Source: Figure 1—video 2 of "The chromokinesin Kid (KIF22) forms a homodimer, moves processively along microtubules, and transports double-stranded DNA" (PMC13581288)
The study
The authors purify full-length human and Xenopus Kid, a kinesin-10 with a motor domain, a short coiled-coil and a DNA-binding tail, from Sf9 insect cells. They test its oligomeric state, its behaviour on microtubules and its interaction with DNA in vitro.

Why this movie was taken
It is part of the basic single-molecule description of the full-length protein. There are no cells. Human Kid fused to mNeonGreen at its C-terminus (bright spots, shown in grey) is imaged by TIRF microscopy in a glass chamber with taxol-stabilised pig-brain microtubules fixed to the glass, in buffer with 2 mM ATP. The matching kymograph used 20 pM Kid; the movie's concentration is not stated. Single panel; no separate microtubule channel is shown, and microtubule polarity is not marked. Recorded at 0.5 frames per second (2 s apart); about 301 distinct frames, so roughly 10 min; some file frames are repeats. Field 30 × 7 µm; no printed clock or scale bar.

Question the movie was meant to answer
How do individual spots of full-length human Kid behave on a microtubule over time?

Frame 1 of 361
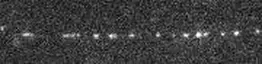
Full-length human Kid molecules are bound along a single taxol-stabilised microtubule, which is unlabelled here and shows itself only because about a dozen mNeonGreen spots fall on one nearly straight line across the 30 µm field. Almost none sit on the surrounding glass, so the binding is to the microtubule and not general sticking. Kid still in solution adds little signal, because it diffuses too fast and mostly lies outside the thin TIRF layer.

In dividing cells, Kid holds chromosome arms through its DNA-binding tail while its motor domain uses ATP to work toward microtubule plus ends, helping push the arms away from the spindle poles. Here there is no chromosome, and 2 mM ATP keeps the motor supplied with fuel. The test is whether one spot can take many steps without letting go, which usually needs two motor heads working in turn, or whether it only binds briefly, diffuses or stays put.

The spots differ in brightness and some are drawn out along the microtubule. These are probably neighbours too close to resolve, or complexes with different numbers of Kid, though movement during the exposure could also stretch them. One frame cannot show motion or direction, and the microtubule's polarity is unmarked.

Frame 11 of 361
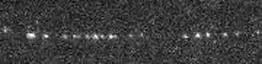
Over roughly 16 s, the Kid molecules behave as a mixed population: most hold position on the microtubule, but a few already move, all rightward. In the right-hand cluster, one bright complex separates from a stationary neighbour and gains about 0.9 µm in nearly every successive view, roughly 60 nm/s. Near the left end, a second Kid gains about 1 µm, until it joins a stationary spot. Steady one-way progress beside fixed neighbours fits ATP-driven stepping better than stage drift or unbiased diffusion, though two runs in a crowded field are only a first hint.

Several other spots toward the right end stay within a few tenths of a micron, one of them only fading. These molecules are held or paused despite 2 mM ATP, perhaps because the motor is inactive or the tail, which carries a second microtubule-binding site (PMC9302971), clings to tubulin.

Elsewhere the population turns over. A spot near mid-field disappears within a few seconds and a faint neighbour follows, leaving a bare stretch; they detached or bleached. Between the left-end group and mid-field, a Kid appears within 2 s, more than a micron ahead of the nearest spot, and stays there, most simply a new landing.

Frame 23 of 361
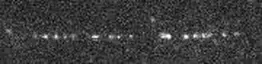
Kid walkers keep advancing on the right while other Kid molecules load onto the microtubule. Over about 20 s, the bright complex in the right-hand cluster gains a further 0.6–0.7 µm rightward (near 35 nm/s) in small increments, slipping back only slightly once or twice. In the left half, a fainter Kid creeps up to a stationary bright neighbour over about 1 µm, at a similar speed, and another appears to leave a fixed spot and gain nearly 1 µm. The shared direction strengthens the case for ATP-driven stepping, although crowding makes the fainter links less certain. Most other spots hold position, so pauses are common and drift is unlikely.

The bare stretch is reoccupied, probably by landing: a Kid appears nearly 3 µm ahead of a fading spot within 2 s, too fast for the walkers seen here. The signal there shifts slightly right, then about 1 µm back left, and ends as a bright two-lobed patch. That reversal suggests one-dimensional diffusion, with Kid loosely held, or one molecule replacing another. The final brightening suggests a second complex arrived.

One Kid at the far right is lost by detachment or bleaching.

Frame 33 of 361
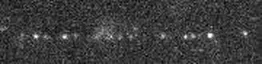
One Kid complex completes more than two microns of slow, directed motion. The bright spot in the right-hand cluster gains another 0.6–0.7 µm rightward over about 16 s, so since the first seconds it has covered about 2.4 µm at roughly 45 nm/s, with only small backward shifts. Neighbouring Kid stays fixed beside it, which rules out drift, and so long a one-way path is unlikely for unbiased diffusion. In the left half, a fainter Kid probably advances about 0.7 µm in the same direction within 10–13 s before stopping near a favoured site.

The mid-field patch shows no such progress. It shrinks to one spot, becomes two-lobed again and finally dims, its centre wandering by less than a micron. Molecules are probably arriving and leaving, perhaps with short diffusive excursions.

Near the right end, a spot vanishes and about 4 s later another appears over 2 µm farther along. A single molecule would have needed roughly 0.6 µm/s or more, so loss plus fresh landing is likelier. The broad haze left of mid-field is probably an out-of-focus Kid aggregate passing by; Kid underneath it remains visible.

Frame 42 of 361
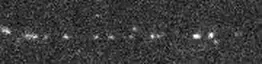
Kid complexes come apart and regroup along the microtubule over roughly 14 s, while the main walker nearly stops. The brightest spot in the right-hand cluster, which had walked more than 2 µm, broadens and then resolves into two about 0.5 µm apart, so it probably held at least two Kid molecules or complexes. One stays almost still, gaining no more than about 0.2 µm. The other shifts backward by about 0.2 µm, then covers most of the gap to the next spot, which brightens and elongates as though they had joined. Such a jump against the walking direction fits one-dimensional diffusion better than stepping, though bleaching plus a landing cannot be excluded. The long approach and this slip together suggest that Kid can step and can also slide.

A mid-field spot shows up about 1.2 µm further left within 2 s and then stays near there; it may have hopped or been replaced. By the end a second part lies just ahead of it.

The haze is gone, and two stationary Kid spots remain where it passed. The far-right spot is lost by detachment or bleaching.

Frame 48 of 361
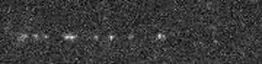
Kid unloads from one stretch of the microtubule and reloads on another within roughly 10 s. The two brightest right-hand spots first dim while staying in place, so those complexes probably lost Kid molecules or bleached part by part. Both then vanish between two consecutive views, although they are about 2 µm apart. Chance detachment or bleaching could explain this, but so could a local lift of the microtubule out of the TIRF layer; fixed Kid elsewhere on the line stays bright, so focus was not lost there.

In the left half, one stationary Kid spot fades, then a brighter pair about 0.6 µm apart occupies its place within about 2 s, most simply new landings. The two-part mid-field complex shifts about 0.6 µm right within 2–4 s, then hovers, a short burst of stepping or a diffusive hop.

Near the left end, one Kid moves the other way, about 0.7 µm backward in 8 s, beside a neighbour that never moves. This is probably diffusion along the lattice, though exchange could mimic it. Most other Kid spots hold position throughout.

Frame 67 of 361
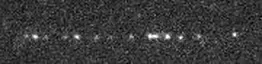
Kid walkers are active on both halves of the microtubule over roughly 32 s, while the emptied stretch reloads by landing. Right of mid-field, a dim Kid advances rightward in nearly every view, about 1.5 µm in 25–28 s (50–60 nm/s), passing close to brighter spots that come and go around it. Near the left end, the Kid that had slipped back turns round and walks about 1.2 µm rightward at roughly 50 nm/s until it reaches a stationary neighbour. Farther along, another gains about 1 µm at a similar speed and merges with a fixed spot, and the right-hand member of a nearby pair shifts about 0.5 µm right and then stops. Fixed neighbours rule out drift, so slow ATP-driven stepping with pauses is the best reading, even if exchange blurs single links.

Two Kid spots appear along the bare right-hand part and then hold position, so this microtubule still binds Kid and lies within the TIRF layer. Within the last 5 s several bright ones appear together just right of mid-field, probably new landings, perhaps of complexes with several Kid molecules.

A spot among these first shifts about 0.7 µm backward in 8 s, so some Kid probably also diffuses.

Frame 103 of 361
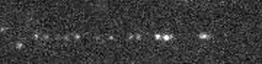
Directed motion by full-length Kid is now clear in part of this population. Over about 60 s, several spots in the right half advance, all rightward. The dim walker covers another 1.6 µm in the first 22 s (about 70 nm/s) until it meets a Kid spot that has not moved; a much brighter complex then stands there and only creeps, so a landing probably added to it. Near the right end, a brighter Kid leaves a stationary partner and moves out about 1.7 µm in 30 s (near 60 nm/s), with one pause of about 10 s. The mid-field complex also creeps rightward, its trailing edge gaining nearly 1 µm. A shared direction suits ATP-driven stepping better than unbiased diffusion, and suggests the plus end lies to the right, though polarity is unmarked.

Most left-half spots hold position almost throughout, ruling out drift. These are probably inactive or tightly held molecules, or favoured binding sites that refill.

The far-right stretch finally empties by loss or bleaching. Near the left end one spot lies well off the line, perhaps Kid stuck to glass; another appears where the microtubule itself bends.

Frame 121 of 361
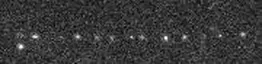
Part of the Kid population is walking, and this interval gives the fastest clear run so far. A Kid that appears left of mid-field advances in almost every view, about 2.3 µm in 16 s (near 140 nm/s). Its path crosses two spots that had not moved: the first is seen again in place afterwards, so Kid can probably get past a bound neighbour, perhaps on another protofilament. At the second the signals merge and end about 0.4 µm farther out, so which molecule moved on is unclear.

A bright two-part complex right of mid-field also separates. One part stays put, while the other moves outward, about 1.6 µm over 20–24 s (65–80 nm/s). A fainter spot farther right follows at roughly 40–50 nm/s. Repeated same-direction progress fits ATP-driven stepping better than diffusion. If each step is 8 nm, as in other kinesins, the 1.6 µm run needed about 200 without release, which favours two heads working in turn, though the frames cannot count subunits.

Most other Kid spots hold position. One bright spot behind the two-part complex, shifting only slightly, disappears by about 12 s, by loss or a rapid merger. The far-right spots are probably landings. The off-line spot persists, as expected for Kid stuck to glass.

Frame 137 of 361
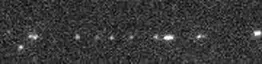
Directed walking continues, and Kid walkers now run into bound neighbours. The walker from the two-part complex advances rightward again, about 1.4 µm in the first 17–20 s (roughly 70–80 nm/s). It then slows and ends about 0.5 µm behind a fainter Kid spot that never moved. That pause may come from a bound molecule acting as an obstacle, though their signals lie close together and blur the final position.

A second Kid complex emerges behind the bright stationary one and approaches in successive views, about 1.4 µm in 10 s (near 0.14 µm/s), until the two can no longer be separated. Its position and speed continue the line of the fast walker from farther back, so it is probably the same molecule, which would then have covered nearly 5 µm. The joint signal becomes larger and brighter, as expected if the walker caught up and stopped there, although fresh landings could add to it. Both runs share the earlier rightward direction, strengthening the case for ATP-driven stepping toward a plus end on that side.

Left-half spots mostly hold position and flicker. At the far right, a Kid spot appears and brightens without visible travel, probably through landings.

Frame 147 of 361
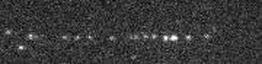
Directed walking goes on, and a Kid walker now leaves the bright complex where an earlier walker appeared to merge. Over about 17 s that complex stretches rightward along the microtubule and then splits. Two bright parts stay fixed, while a fainter one moves ahead about 1.2 µm in its last 11–12 s (roughly 0.1 µm/s), without visible reversal. It may be the earlier walker getting past bound Kid, perhaps on another protofilament, or a different member of the cluster starting to step. Either way, joining a cluster need not end a run.

The walker that had paused behind a faint neighbour resumes too, gaining about 0.6 µm in 5 s, then creeping and finally dimming. That corrects the obstacle reading: if the neighbour blocked it, the block was temporary. Switching between moving and held states could explain both runs.

Left of this cluster, Kid spots mostly hold position while new ones land. The bright far-right spot dims, then disappears without travelling, by detachment or bleaching.

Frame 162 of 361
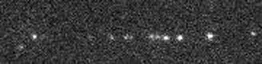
The Kid walker that left the bright cluster keeps going and catches up with another bound complex. It advances rightward in each view, nearly 2 µm in about 18 s (close to 0.11 µm/s), until the two can no longer be resolved. Together with the preceding run from the cluster, this makes nearly 4 µm in one direction without visible reversal, one of the longest sequences so far and further support for ATP-driven stepping. The complex it reached is itself an earlier walker that had slowed to a creep, and it had already brightened, probably by landings, so the final brightness cannot be credited to the new arrival alone.

Kid at the front of the bright cluster now starts to creep outward, about 0.7 µm at only 25–30 nm/s, while its rear neighbour stays fixed. A held molecule can therefore start moving, if slowly. Pauses, tail contacts or crowding could all slow it.

Two long-stationary spots in the left half fade without travelling, by detachment or bleaching. The far-right spot is probably a landing.

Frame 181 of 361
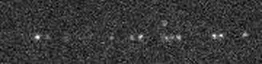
Turnover dominates this half minute, and the fast walking of the last intervals gives way to slow creep. The Kid complex that the walker caught moves rightward but covers only about 0.5 µm in roughly 32 s (about 15 nm/s). The bright spot near the left end creeps about as slowly in the same direction. A mid-left spot and the rear member of the bright cluster stay fixed, so drift is unlikely. Rare steps between long pauses would fit. In the last view a second spot lies about 0.8 µm ahead of the caught complex; it was absent 2 s before, so a landing is likelier than a walker leaving.

The front cluster member creeps about 0.3 µm, dims, then brightens and ends slightly behind where it began, so Kid was probably exchanging there. Behind the cluster, one of two Kid spots vanishes, while the other may slip back about 1.2 µm in 5–7 s, by diffusion or replacement; the cluster's rear member dims sharply. At the far right, spots come and go within a few seconds, suggesting brief landings, until one binds and holds. The off-line spot near the left end fades almost to background.

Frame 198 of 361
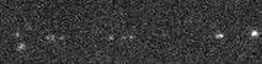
Directed walking resumes at the far right, where one Kid complex switches from held to moving. It stays put for the first 8–10 s, then advances rightward in every view, about 1 µm in 17–20 s (50–60 nm/s). Its brightness varies, perhaps through exchange or movement in depth. So not every spot there is a brief landing, and a long pause need not mean a dead motor.

To its left, the creeping complex gains roughly 0.2–0.3 µm while the spot ahead barely moves, until the pair becomes one elongated signal. Slow stepping up to a held neighbour would fit, although exchange could shift the overlap.

Elsewhere Kid mainly unloads. The bright cluster's front member brightens and creeps outward about 0.2–0.3 µm, then vanishes within about 3–4 s. The rear fades later without travelling, leaving that stretch bare, by detachment or bleaching. The bright left spot also dims and disappears. Two mid-left spots stay fixed, arguing against drift.

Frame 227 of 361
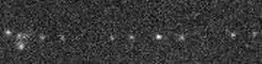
Kid reloads the bare stretch right of mid-field by landing, and the movement there is mainly undirected. One Kid shifts about 0.5 µm rightward, then returns to where it began and is lost within about 16 s. A second drifts backward in stages, about 1.2 µm over 32 s, until it reaches the fixed mid-field spot. A third signal leaves another fixed spot, moves out about 1 µm and comes partly back. Such back-and-forth displacement beside stationary neighbours suggests one-dimensional diffusion, with Kid loosely held by motor or tail, though exchange could mimic parts of it. Farther along a Kid lands and holds position to the end; a later bright one appears with no plausible path from its neighbours, so it probably landed.

At the right, the creeping pair gains about 0.6 µm (20–25 nm/s), while a Kid that landed ahead of it shifts forward, then back. Both vanish within about 8 s without visible travel, by detachment or bleaching, and one spot later lands nearby. The former walker stalls and dims at the field edge, where an exit cannot be excluded.

Left-half sites lose and regain Kid at nearly fixed positions, again suggesting favoured binding sites. The off-line spot has returned, by blinking or rebinding.

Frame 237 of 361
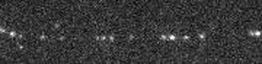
Two Kid complexes right of mid-field now walk one behind the other, including a strong new example of directed motion. The brightest complex, a recent landing, advances rightward about 1.5 µm in roughly 17 s (near 90 nm/s). A fainter one appears just behind it and gains about 0.9 µm, apart from one small backward shift, which may be localisation error. The gap widens from under 0.7 µm to about 1 µm, so the two step separately, as expected of ATP-driven motors. After the undirected drift just seen on the same stretch, this shows that Kid there can also step.

The Kid ahead holds position, disappears for several seconds and returns, then shifts about 0.4 µm outward at the end. Farther right, one spot creeps about 0.3 µm, then is lost. Other Kid spots appear too far from it to be the same molecule, so they probably landed. Mid-left Kid stays fixed, ruling out drift.

At the left end, several Kid spots trace a slanted line where the microtubule bends, and one of them creeps along it toward the straight part. The lower off-line spot stays where it was, apart from this path.

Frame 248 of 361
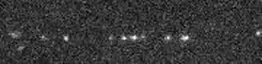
The brightest Kid complex keeps walking, then stalls beside another bound Kid. It advances rightward in successive views, about 1.2 µm in the first 10 s (roughly 0.12 µm/s, among the faster runs here), then slows sharply for 7–10 s. A fainter Kid just ahead flickers and brightens, and the two end as one elongated signal. Crowding could have stopped the walker, as in earlier pauses, but it could also have paused on its own. Its follower first holds still and later gains about 0.6 µm, so the two start and stop independently. The long-held Kid farther along vanishes at the end.

Around mid-field, a bright Kid lands just behind the fixed spot, dips back slightly and then walks rightward, about 1.1 µm in 10 s, reaching and passing the fixed spot's position. Others are lost or land around it.

At the far right, one Kid shifts about 0.8 µm leftward over 12 s while its edge neighbour stays fixed, then is lost. This runs against the shared direction and probably reflects diffusion or exchange, so not all movement here is plus-end stepping.

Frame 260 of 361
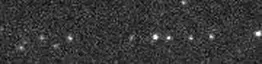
Kid walking continues just right of mid-field, where a walker passes a bound neighbour. The elongated complex resolves into a fixed spot, still in its old place, and the walker, now ahead of it, which gains about 1.2 µm in 18 s (near 70 nm/s) with a brief pause and no reversal. Because both were separate before and after, the bound Kid did not block the walker, which perhaps used another protofilament. The walker then vanishes as a brighter spot appears about 1 µm ahead within 2 s. A single Kid would have needed about 0.5 µm/s, well above earlier runs, so loss plus a landing is likelier. Other complexes behind the fixed spot are lost in place.

The stalled pair farther right becomes one dimmer Kid spot that creeps forward about 0.5 µm (25–30 nm/s), so the stall was temporary. A spot ahead of it lasts one view, probably a brief landing. The former follower never moves, ruling out drift.

In the left half, a recently landed Kid creeps about 0.4 µm in the shared direction. Its neighbour shifts about 0.5 µm leftward and returns, suggesting diffusion or exchange. Kid at the right edge brightens in place, perhaps through added molecules.

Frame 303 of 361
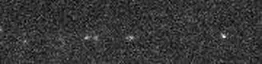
Kid thins out along the microtubule over roughly 70 s, while the left-half molecule that had begun creeping makes a long, slow walk. It gains ground in successive views, about 1.9 µm over 70 s (near 27 nm/s), with almost no reversal. Mid-field Kid stays fixed throughout, ruling out drift. Such even progress, followed view by view, fits slow ATP-driven stepping better than diffusion. Finally a second spot lies about 1 µm ahead, probably a landing, since the walker is still in its place.

Right of mid-field, the brightest complex vanishes within a few seconds. The Kid that had been creeping ahead of it goes slightly farther, then slips back about 0.8 µm in 10–12 s and is lost, so even a forward-moving Kid can lose ground, probably by diffusion. The long-stationary neighbour disappears about 70 s in. The edge Kid disappears as one appears about 2.5 µm backward; loss plus landing is likelier than a fast reversal. Few replacements persist, so losses by detachment or bleaching now outpace loading, perhaps because soluble Kid is depleted.

At the left end, spots again trace the slanted path where the microtubule bends.

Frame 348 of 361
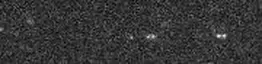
Kid keeps landing over roughly 75 s, and the clearest movement now goes both ways. Right of mid-field, one bright Kid first shifts outward, then appears to move about 2.4 µm backward over some 22 s (near 0.11 µm/s) with no forward shift. It then gains about 1 µm forward in 8 s, wavers and is lost. So even a backward path, if one molecule made it, is not what plus-end stepping predicts. Kid may be diffusing along the lattice, or loss and landing may be joined at one jump, because the path crosses a fixed spot that disappears at that moment. A crossing microtubule of opposite polarity cannot be excluded without a microtubule channel.

Behind it, another Kid lands and walks about 1.1 µm forward over 28 s (near 40 nm/s), then slips back about 0.7 µm and sits close to a fresh landing, forming a pair.

The slow left-half walker is lost; a brighter Kid about 1 µm ahead creeps forward about 0.4 µm and disappears too. Most other landings last only one or two views, so binding is often brief. Mid-field and far-right Kid remain held throughout, ruling out drift. The second spot beside the far-right one probably landed.

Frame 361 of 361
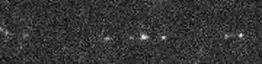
Directed walking is clear again in the final 22–26 s. The close Kid pair right of mid-field separates: its rear member stays put while the front one advances rightward about 1.3 µm. Most of that comes within 8 s (0.12–0.15 µm/s, among the faster runs here), after which the front member nearly stalls. Fixed Kid just behind the pair and near the right end rules out drift. This front member is the one that had walked forward and then slipped back, so the same molecule, if it was not replaced, can step, slide and step again.

In the last view, a bright Kid signal appears about 0.5 µm behind the rear member, probably a landing. Near the right end, one of the held pair is lost, and the Kid appearing 1.7 µm ahead at the close probably landed too. Left-half Kid mostly binds briefly.

Overall, full-length human Kid mixes micron-scale, mostly one-way runs with long pauses, occasional backward slips and constant exchange. This fits a processive but intermittent motor, though its subunit number cannot be read here.

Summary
Full-length human Kid binds from solution to a fixed microtubule, where its ATP-driven motor can step along the lattice while its tail, which carries a second microtubule-binding site (PMC9302971), may add grip. Directed motion is present from the first seconds: one bright complex walked rightward about 2.4 µm in the first 50 s (near 45 nm/s), and fainter ones shared its direction. From about 90 to 135 s a dim Kid walked roughly 3 µm at 70 nm/s. Walking was strongest at about 180–270 s, when one Kid could be followed for nearly 5 µm at 140 nm/s and others for about 4 µm at 60–110 nm/s. Creep, turnover and some back-and-forth drift then dominated until about 370 s. Runs returned at about 370–430 s, and one left-half Kid crept over 2 µm at 25–30 nm/s until about 505 s. Occupancy thinned, though landings continued, and the last 80 s held both a backward path and renewed forward walking. One mid-field Kid spot stayed in place, hardly dimming, for the whole 10 min, which rules out drift along the microtubule.

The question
The movie largely answers this. Single spots of full-length Kid can move processively: many advanced 1–5 µm, nearly all in one shared direction, at roughly 25–150 nm/s. The clearest evidence is frames 2–33, 53–80, 105–162 and 227–259, with a late example in 348–361. Motion is intermittent, with long pauses and many spots that never move before they are lost. Some spots also slip backward by about 1 µm, and one path reached 2.4 µm, so diffusion or exchange is mixed in. The movie cannot show that the shared direction is plus-end directed, how many Kid molecules each spot holds, or true dwell times. Earlier work described purified KIF22 as a monomer (PMC9302971); runs this long would fit a dimer more easily, but small clusters, or the biased diffusion described for monomeric KIF1A (PMC7913626), are not excluded. Crowding makes some tracks uncertain; sparser Kid and marked polarity would help.

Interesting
1. Kid switches between held, stepping and slipping states: a far-right spot waited 8–10 s, then walked (frames 181–198), and one Kid walked forward, slipped back and walked again (326–361). Tail contacts with tubulin or autoinhibition could control this. I am moderately sure of the switching, not of its cause. Compare tail-deleted Kid, different salt and ATP levels, and ATP analogues.

2. Walkers can stall beside bound Kid, but some get past: one crossed the fixed mid-field spot and was resolved ahead of it (frames 242–259), and a faster one probably did the same (109–121). This could matter where many motors crowd chromosome arms. Confidence is moderate for both. Two-colour Kid at low density, with and without dead-motor roadblocks, would test whether walkers change protofilament.

3. Some sites hold or regain Kid at nearly the same place: one mid-field site stayed occupied for all 10 min, and others emptied and refilled (frames 103–121, 260–315). Lattice defects or tubulin differences might favour binding, but blinking or one immobile aggregate could mimic it. Confidence is low. Map landings over many microtubules, measure fluorophore blinking on glass-bound Kid, and compare microtubules with induced defects.

